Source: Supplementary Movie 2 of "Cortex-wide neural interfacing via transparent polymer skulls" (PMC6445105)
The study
The authors make See-Shells, transparent polymer skull replacements (a clear PET film on a 3D-printed frame) implanted over the dorsal cortex of mice, and test them for imaging brain structure and activity and for combining imaging with probes.

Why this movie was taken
To combine two-photon calcium imaging through the implant with video of behaviour. An awake Thy1-GCaMP6f mouse is head-fixed on a disk treadmill. The main greyscale picture is the behaviour camera's side view of the mouse. The inset at lower right is two-photon imaging of layer 2/3 neurons in the hindlimb region of the primary motor cortex, field about 350 x 350 µm, in pseudo-colour showing change in fluorescence. GCaMP6f is a calcium indicator (brighter when calcium rises), expressed in pyramidal neurons. The authors scored movement of nose, forelimb, hindlimb and disk from such videos. A label reads "5X SPEED"; no clock is visible in the first and last frames. The colour scale is not stated.

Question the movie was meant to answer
What does the mouse do while head-fixed, and does calcium activity in these neurons differ between behaviours?

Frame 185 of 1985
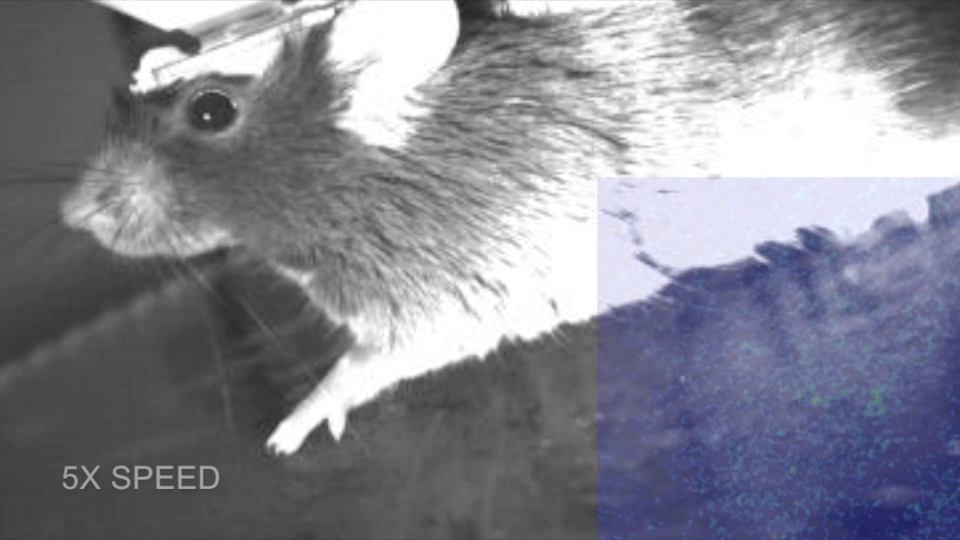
The system is a motor circuit filmed together with the behaviour it may help control. In mouse motor cortex, layer 2/3 pyramidal neurons combine input from sensory cortex, other cortical areas and thalamus, and strongly drive layer 5 cells, whose axons reach the brainstem and spinal cord. When a neuron fires, voltage-gated channels let calcium in. GCaMP6f binds it and brightens within tens of milliseconds, then fades over a few hundred (half-decay about 0.14 s in one Thy1-GCaMP6f line, PMC4177405), so the signal is a smoothed report of spiking. The head is fixed but the limbs can push the disk, so the experiment can ask whether hindlimb-area neurons respond differently when the mouse walks, moves only its forelimbs or nose, or rests. Any difference could reflect motor command, sensory feedback from the limb, or arousal.

Here the mouse is awake, eye wide open, with a forepaw extended toward the disk; one frame cannot tell a stride from a standing posture. At least one neuron is probably already active. The calcium picture is still fading in over the video, at roughly an eighth of full strength, so activity looks much weaker than it is. Allowing for that, one spot about the size of a cell body stands well above the speckle, and a second, fainter one is less certain. The pale area and fur edges in the inset are the mouse's own body showing through, not cortical activity.

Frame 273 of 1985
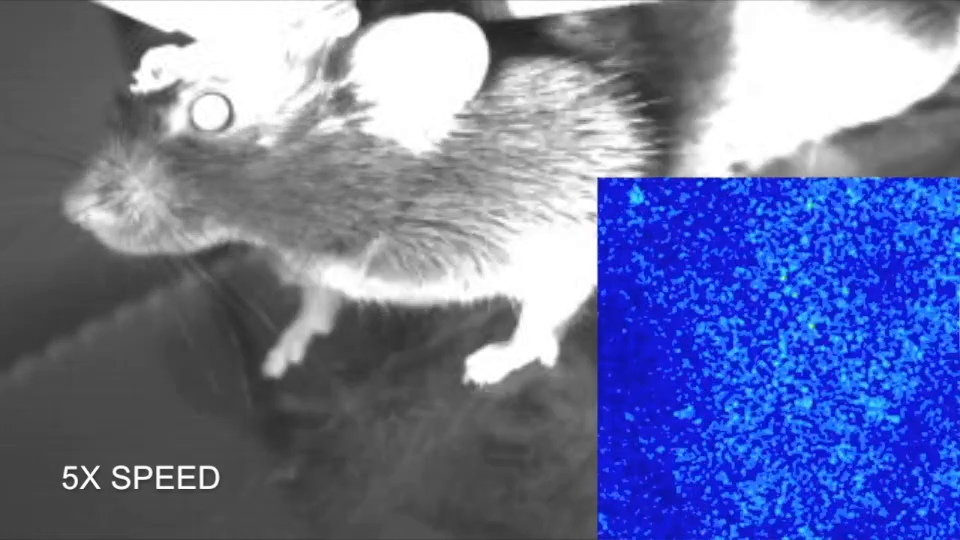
The mouse ends one movement bout, pauses, then starts a second, and hindlimb-area neurons are active in both bouts and quiet between them. At first the trunk and paws shift from moment to moment. The mouse then holds a fixed posture for about 5 seconds of real time, with a pellet resting under its paw, and no soma-sized spot appears. Next the forelimbs reposition, the disk carries the pellet away and the posture keeps changing, which fits a stepping bout; by now the trunk is hunched and rotated.

The neuron seen in the first frame brightens in the first bout and again at the same site in the second. A second neuron, about 65 µm away, lights near the end of the first bout and again early in the second, together with a spot cut off by the field edge. A third soma-sized spot flashes once as the second bout develops. Each is about 15 µm across, as expected for a cell body, and diffuse signal rises only once movement has begun. So a few cells, not the whole field, are recruited around movement, but motor command, limb feedback and arousal could each do this.

The newly bright pupil is probably infrared excitation light leaving through the eye.

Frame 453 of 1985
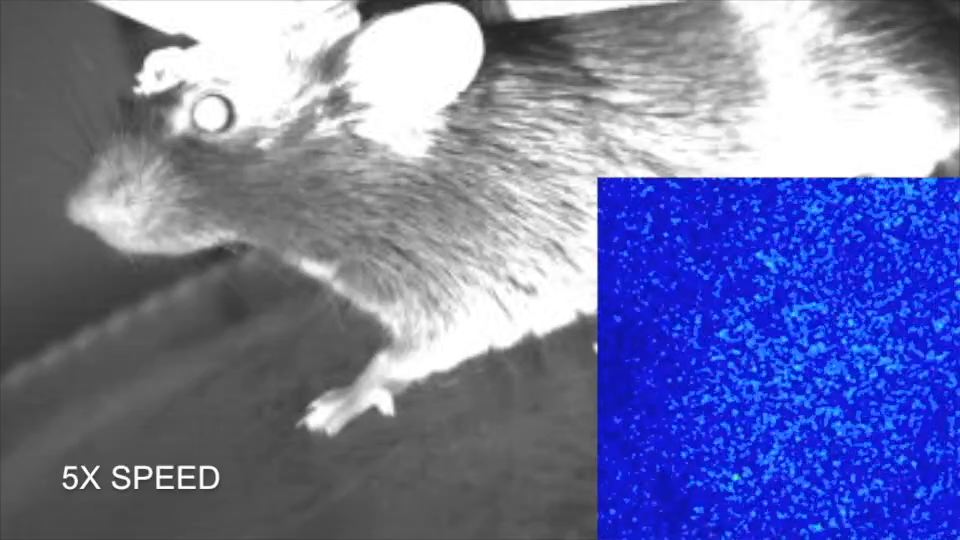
The mouse ends its movement bout and settles into a quiet stance, and the hindlimb-area neurons return toward baseline. The bout runs on briefly, with the trunk stretching, gathering again and stretching once more as the paws step. The near forepaw is then planted on the disk and creeps forward only slightly, which looks like postural adjustment rather than stepping. The hindlimbs are hidden behind the inset, so small movements there cannot be excluded.

The first neuron brightens for the last time while the trunk is still moving. As the trunk stretches out, it is the second neuron, about 65 µm away, that lights instead, so the late signal is a handover between two cells rather than one cell firing on. Both sites fall silent within a few seconds of real time as the stance begins, and the corner spot goes too. Diffuse signal drops more slowly, reaching its resting level only after the small forepaw adjustments end. This fits activity tied to movement, with neuropil input or arousal perhaps outlasting the steps, but it still cannot separate command, feedback and arousal.

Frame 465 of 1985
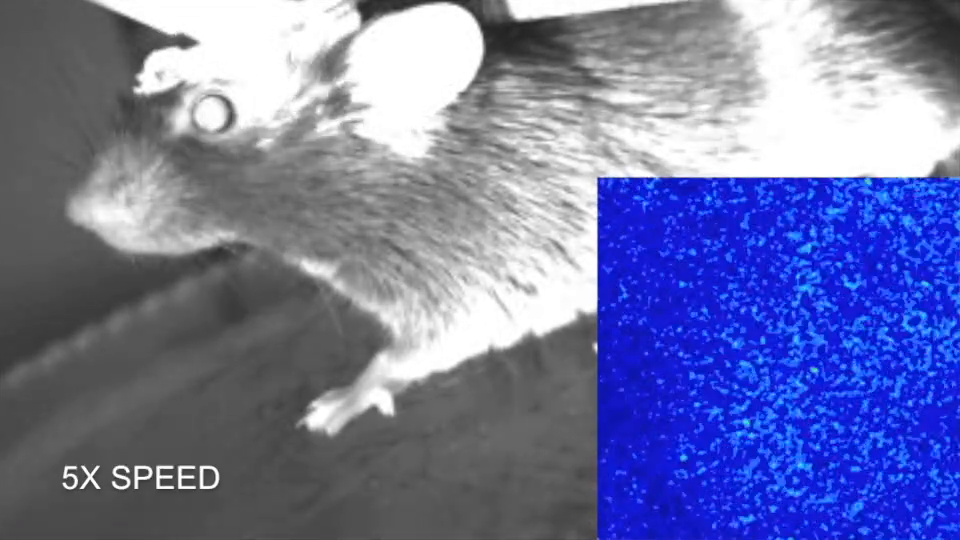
The mouse stays in its quiet stance, and the hindlimb-area neurons stay near baseline. The nose, the planted forepaw and the visible trunk hold still, and GCaMP6f shows only shifting speckle, with no soma-sized spot lasting from one moment to the next. The previously active neuron has not visibly fired again, which fits its earlier link to movement. However, this is a short continuation of the same rest period, not an independent test, and sparse single spikes could be lost in the noise.

The eye and nearby scalp switch abruptly between dark and bright while the eye stays open, so this is neither a blink nor a change in arousal. It supports the earlier reading of excitation light passing through the head, probably flickering because laser scanning and camera exposure are out of step. When backlit, the pupil looks wide and of similar size each time, giving no sign of a large arousal shift, although glare blurs its true edge.

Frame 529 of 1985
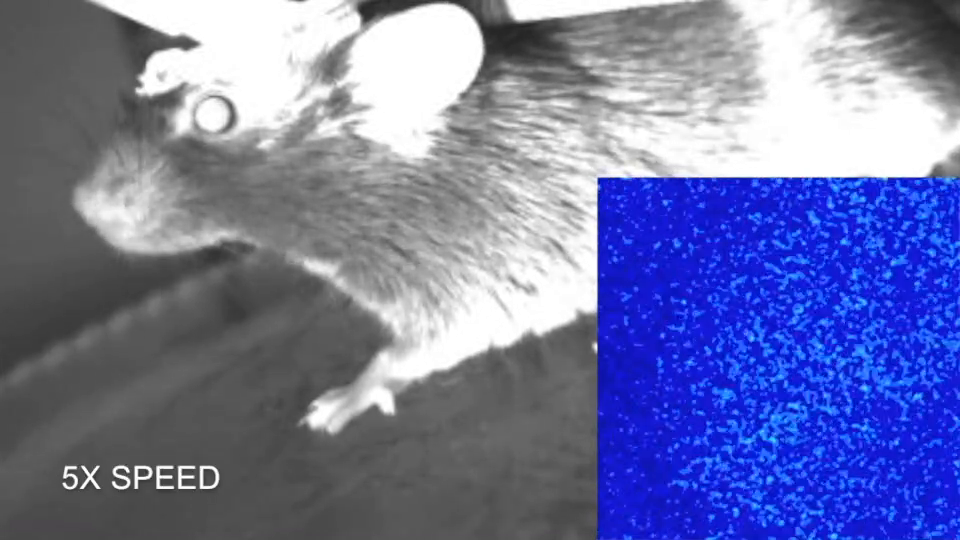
The mouse prolongs its quiet stance, then makes a small snout movement at the end, with no clear response from the hindlimb-area neurons. The forepaw stays planted and the visible trunk holds still, while the nose tip draws back slightly and the whiskers shift. This could be a sniff, a whisk or a brief twitch; one late change cannot show a rhythm.

GCaMP6f still shows only changing speckle. Faint patches appear at different places, including one around the time of the snout movement, but none persists as a soma-sized spot, and the earlier neuron stays quiet. This weakly suggests that facial movement alone does not strongly recruit these cells, as expected for a hindlimb region, but the movement is tiny and a delayed response could still follow. Speckle remains sparser along one side of the field, so that difference is probably uneven signal or tissue rather than a calcium event.

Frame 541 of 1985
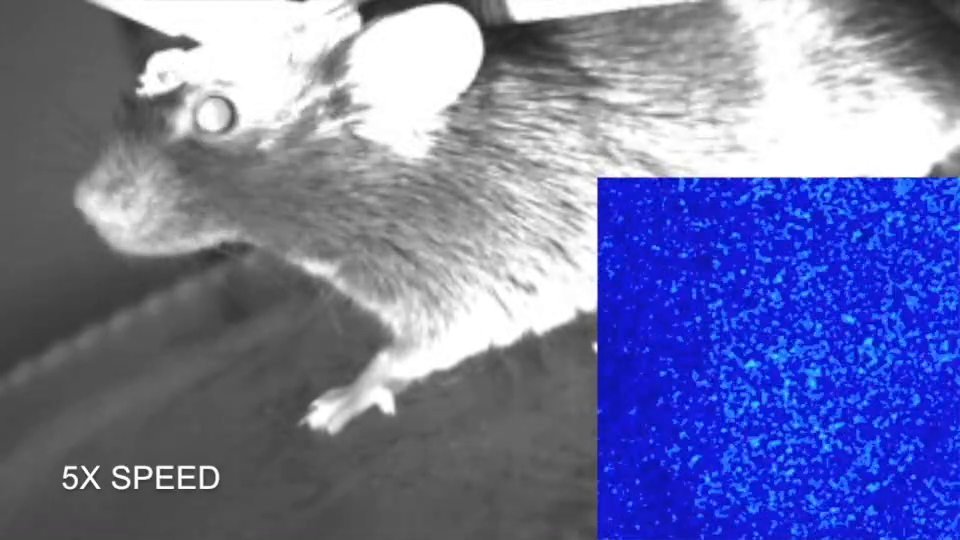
The mouse stays in its quiet stance, and the hindlimb-area neurons show no delayed response to the snout movement. The forepaw remains planted and the visible trunk is still. Only slight changes in the snout and whiskers continue, too small and too sparsely sampled to distinguish sniffing from whisking.

GCaMP6f shows changing speckle, with a few brighter points near the middle of the field at the end, but none is soma-sized or stays in place. If playback is about 25 to 30 frames per second, fivefold speed makes this interval roughly two seconds of real time, longer than a typical GCaMP6f rise and decay. A strong delayed burst would therefore probably have shown, which modestly strengthens the view that tiny facial movements do not strongly recruit these cells. Single spikes, or activity in neurons outside this plane, could still be missed.

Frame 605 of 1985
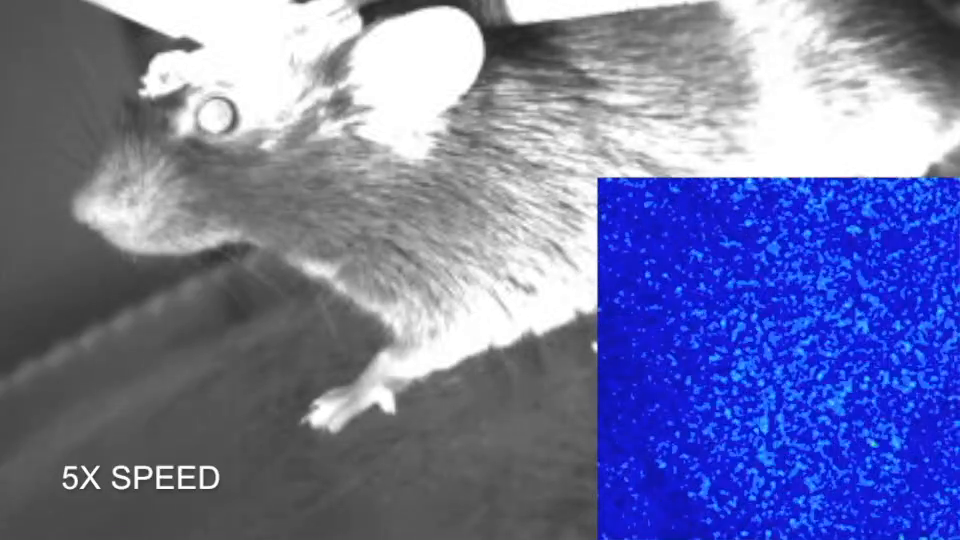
The mouse keeps its quiet stance and its snout comes back to rest, with at most a faint response in the hindlimb-area tissue. The nose, raised since the earlier movement, stays slightly lifted and shifts a little in the first part of the interval. It then drops back and holds still for the rest, while the planted forepaw does not move. One lift held for several seconds, with small changes on top, looks more like a change of snout posture or a spell of sniffing than a sustained whisking bout. Mice sniff and whisk at several cycles per second, too fast to resolve here.

GCaMP6f speckle rearranges throughout. Shortly after the snout has settled, a small faint cluster near the middle of the field shows for a few seconds of real time, then disperses. It is weak but compact and lasts longer than chance speckle usually does, so it may be one neuron firing sparsely at rest. The neurons seen in the movement bouts stay quiet. At the assumed playback rate, this interval adds about 11 to 13 seconds, strengthening the case that small facial movements without visible limb movement do not strongly recruit those cells.

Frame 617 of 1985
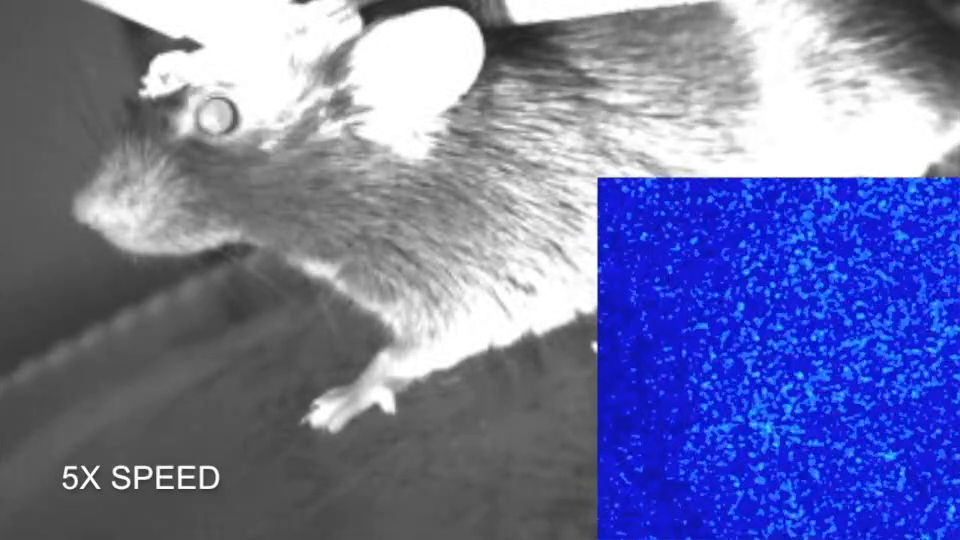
The mouse holds its quiet stance, and the hindlimb-area neurons show no clear burst. The planted forepaw, visible trunk and nose tip stay in place, and the fine whisker differences are too slight to count as a new bout of sniffing or whisking. Facial movement therefore seems to have paused or become very small, while postural muscles presumably keep the limb loaded without stepping.

GCaMP6f speckle still rearranges, but a loose, faint patch below the middle of the field recurs in roughly the same place, including at the end, after weakening in between. It could be a weakly active neuron or neuropil, or simply tissue where higher baseline signal or noise crosses the display threshold more often. Its ragged outline and low contrast make it much less convincing than the soma-sized spot seen during movement. With no matching change in behaviour, it offers no evidence of movement-linked firing, though occasional spikes at rest remain possible.

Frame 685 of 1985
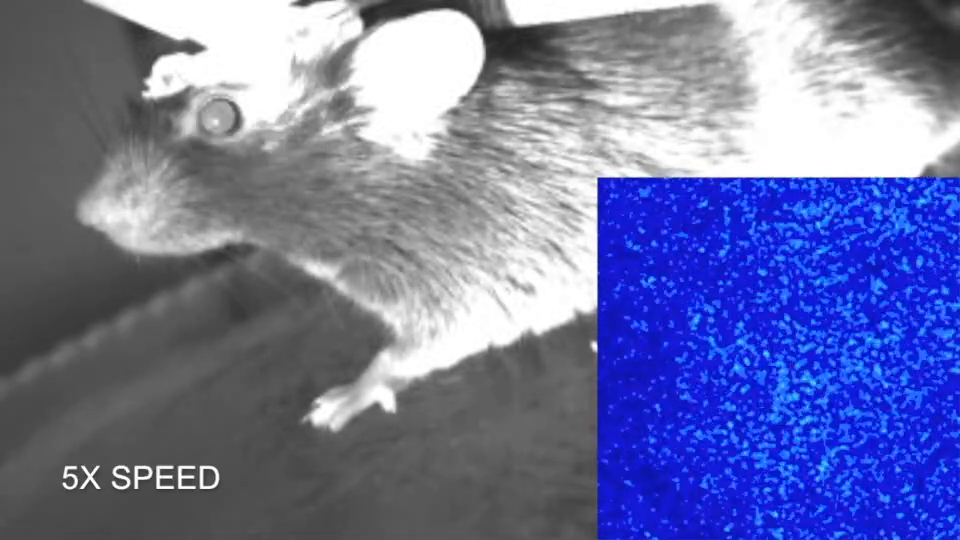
The mouse continues its quiet stance, and the hindlimb-area neurons produce no clear soma-sized response. The forepaw stays planted and the visible trunk does not shift. The snout twitches very slightly once, perhaps part of a sniff, and returns; otherwise the nose keeps its place relative to the eye. Muscle tone presumably supports the body without stepping.

The loose GCaMP6f patch below the middle of the field becomes a little denser early on, then disperses while the posture is unchanged. At its densest it is roughly 40 to 50 µm across, several times wider than a layer 2/3 soma, and ragged. That makes one active cell body less likely and favours a brief rise in neuropil, where many axons and dendrites contribute, or chance grouping of noise. Another faint patch at the end lies nearer the middle, so it is not convincingly the same source. At the assumed playback rate this adds about 11 to 14 seconds of rest with no sign of the cells that fired during movement.

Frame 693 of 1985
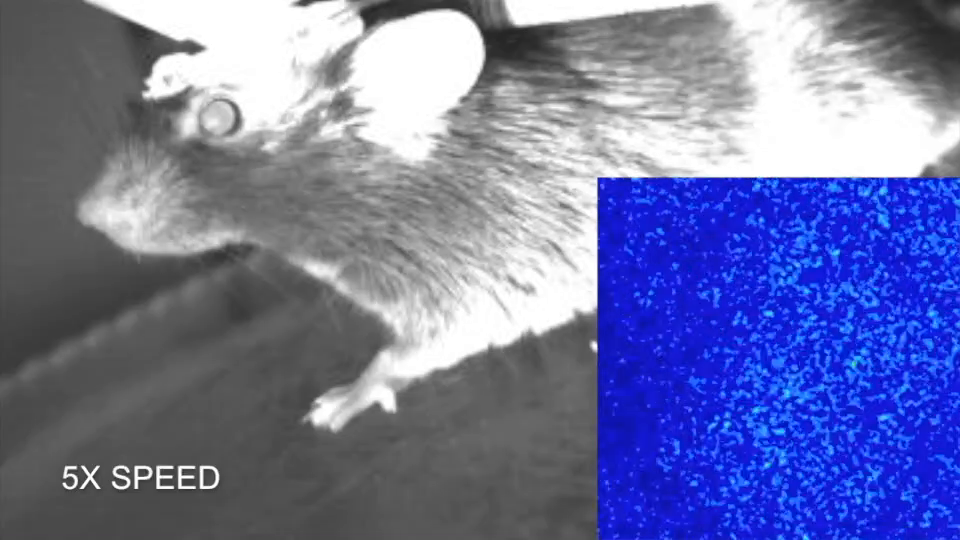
The mouse stays in its quiet stance, and the hindlimb-area neurons again show no distinct soma-sized response. The forepaw remains planted and the visible trunk and nose tip hold still. The whiskers above the snout look fainter at the end, which could be a small whisker movement, but one change cannot establish whisking.

The GCaMP6f speckle becomes more even midway, then groups loosely again just below the middle of the field. This grouping is broad and ragged, and no cell-body outline emerges. Its return near the site noted earlier, without any limb movement, fits weak neuropil fluctuation or a region that crosses the display threshold more easily, rather than a burst from the neuron seen during movement. The sparse side of the field looks emptier at the end, but that is within the speckle's usual variation and is not evidence of inhibition. At the assumed playback rate, this adds only about 1.5 seconds of rest.

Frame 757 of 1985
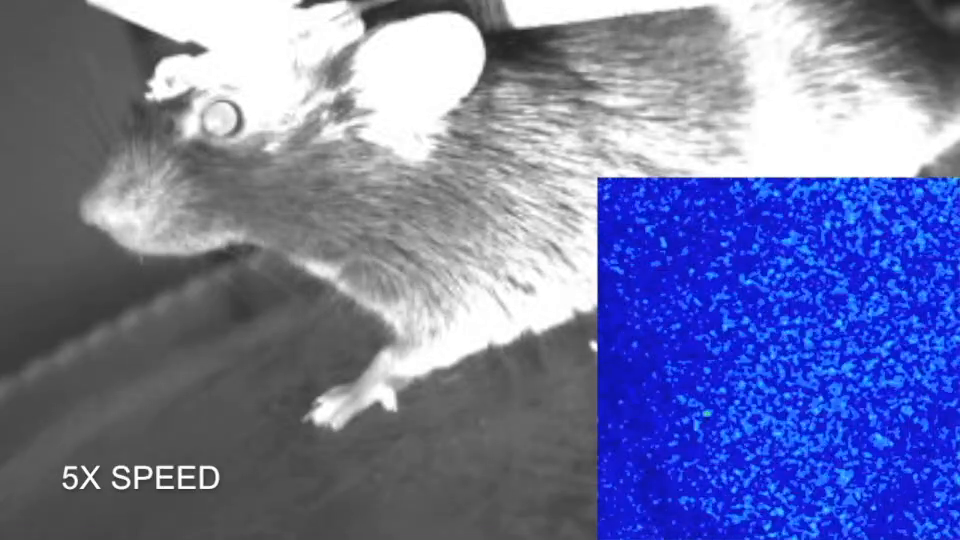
The hindlimb-area tissue shows its first clear soma-like response since the movement bout ended, while the mouse still stands quietly. Late in the interval, diffuse GCaMP6f signal rises across much of the field, and at its height a compact spot cut off by the field edge brightens well above the surrounding speckle. The spot is gone within a second or two of real time, and the diffuse rise has partly subsided by the end. A brief burst in one neuron is plausible, since the indicator would fade between these moments, but its truncated shape leaves an edge artefact possible.

The forepaw stays planted. The snout lifts very slightly as the spot brightens and then returns, so a small facial movement accompanies the signal. The diffuse rise could therefore reflect neuropil input, a moment of arousal or brain motion. If the spot is neuronal, its activity did not require visible stepping, but the hidden hindlimbs prevent a stronger conclusion.

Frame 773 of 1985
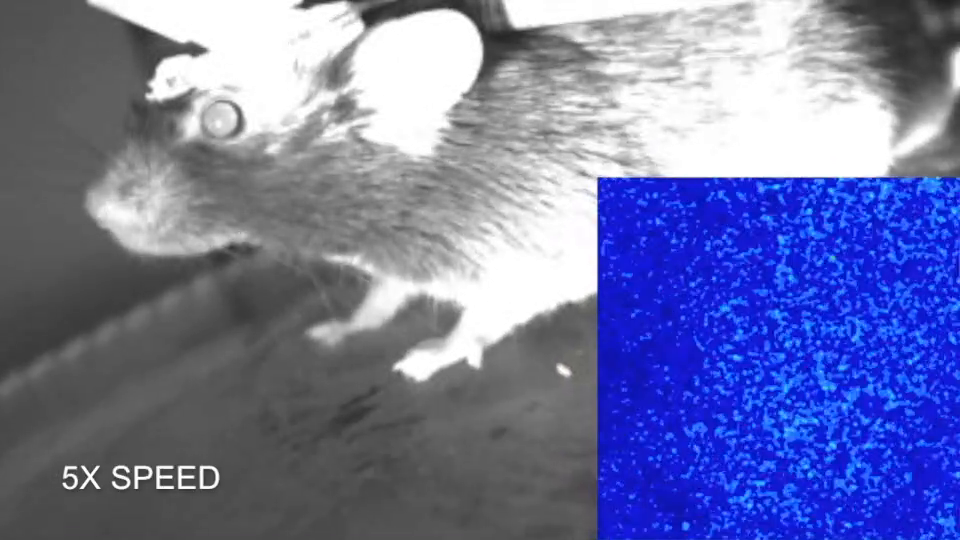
The mouse ends its long quiet stance with a short backward push, repositioning its forelimbs and gathering its trunk, yet the hindlimb-area neurons show no clear soma-sized response. The far forelimb first swings out from beneath the chest while the near paw reaches slightly forward. The near paw then moves quickly back toward the body, and both forepaws end up supporting the chest as the rump draws forward. Meanwhile a pale speck on the disk travels toward the head, so the disk has turned by a distance similar to the paw's own displacement. In forward walking the surface would travel toward the tail, so this looks like a small backward step rather than only a change of stance.

GCaMP6f keeps its shifting speckle, and the neurons of the earlier bouts stay quiet. Forelimb and trunk movement therefore does not always recruit them, which argues against a simple response to any movement. They may need forward stepping or more vigorous effort. The edge spot and diffuse rise came several seconds before this movement, so they could mark preparation or arousal, although one pairing may be chance and the hindlimbs are hidden.

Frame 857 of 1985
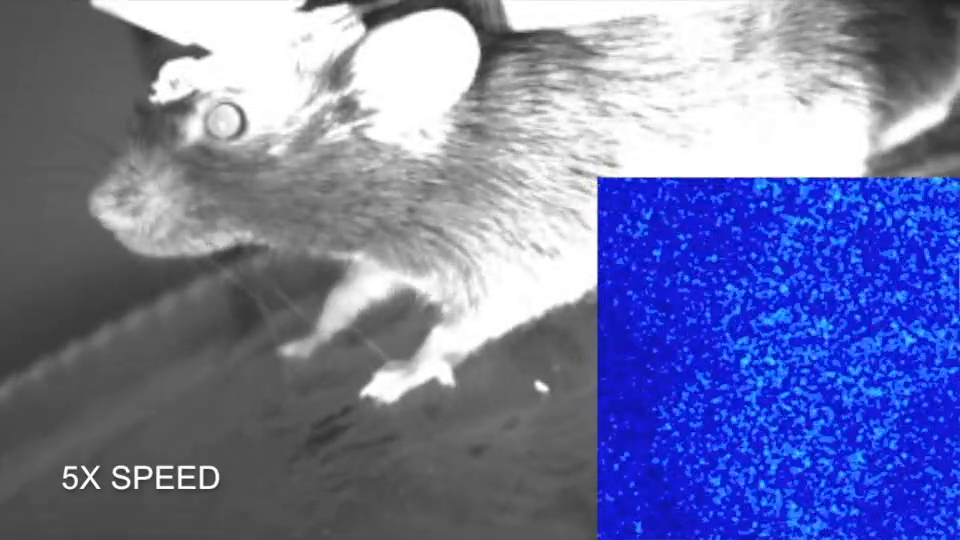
The mouse holds its new stance for most of this interval, then shifts its weight and moves the disk, again without recruiting the neurons of the earlier bouts. Late on, both forelimbs extend forward while the paws, the debris and the dark marks on the disk travel almost together. The planted paws therefore seem to ride with the turning surface rather than step. In forward walking, stance paws travel backward under the body. Here they move toward the head, so the mouse probably pushes or braces backward once more, perhaps against its head fixation. The rump also moves forward, and the hidden hindlimbs may supply some of the force.

A few seconds after the new stance is taken up, a faint soma-sized GCaMP6f spot shows below the middle of the field for about 2 seconds of real time while the mouse is completely still. It may be a neuron active at rest or after a movement, not during it. At the end, speckle is about as dense as in the preceding stillness. Disk motion alone therefore does not reliably recruit the first-bout neurons.

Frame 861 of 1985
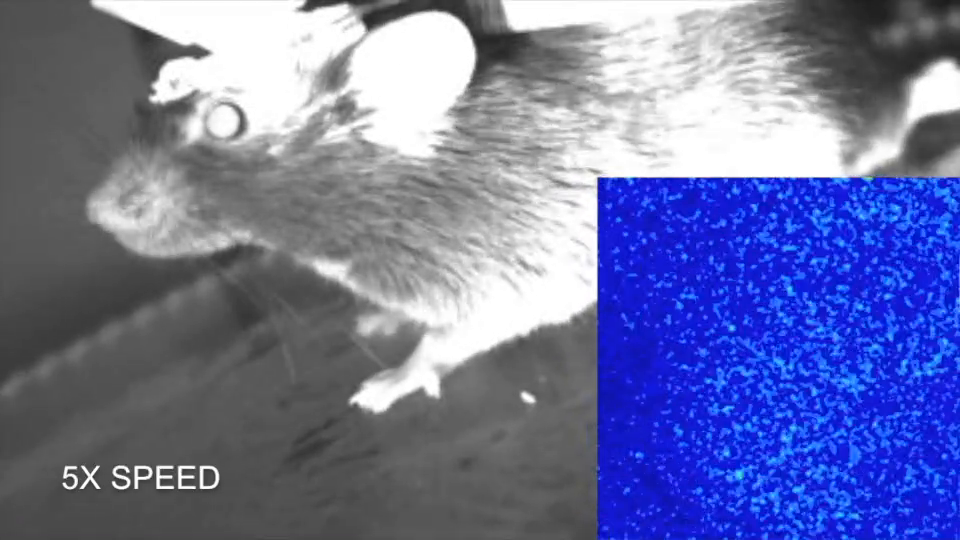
The mouse now appears to take a backward step, and the hindlimb-area neurons still give no distinct soma-sized response. The far forepaw leaves its place ahead of the chest and is drawn back beneath the body, while the near paw, debris and dark marks keep moving together toward the head. Stance paws carried forward by the disk and a swing paw moving rearward are the pattern of backward walking, which strengthens the earlier reading of a backward push and adds a likely swing phase. The rump shifts forward and the tail bends upward, so the hind body is moving too, perhaps to push or rebalance, though the hindpaws remain hidden.

GCaMP6f speckle rearranges without a lasting cluster, and the tiny bright point on the border beside the tail is probably an edge artefact. At the assumed playback rate only about 0.7 to 0.8 seconds pass, so a strong burst should leave some trace, although a response beginning now could still follow.

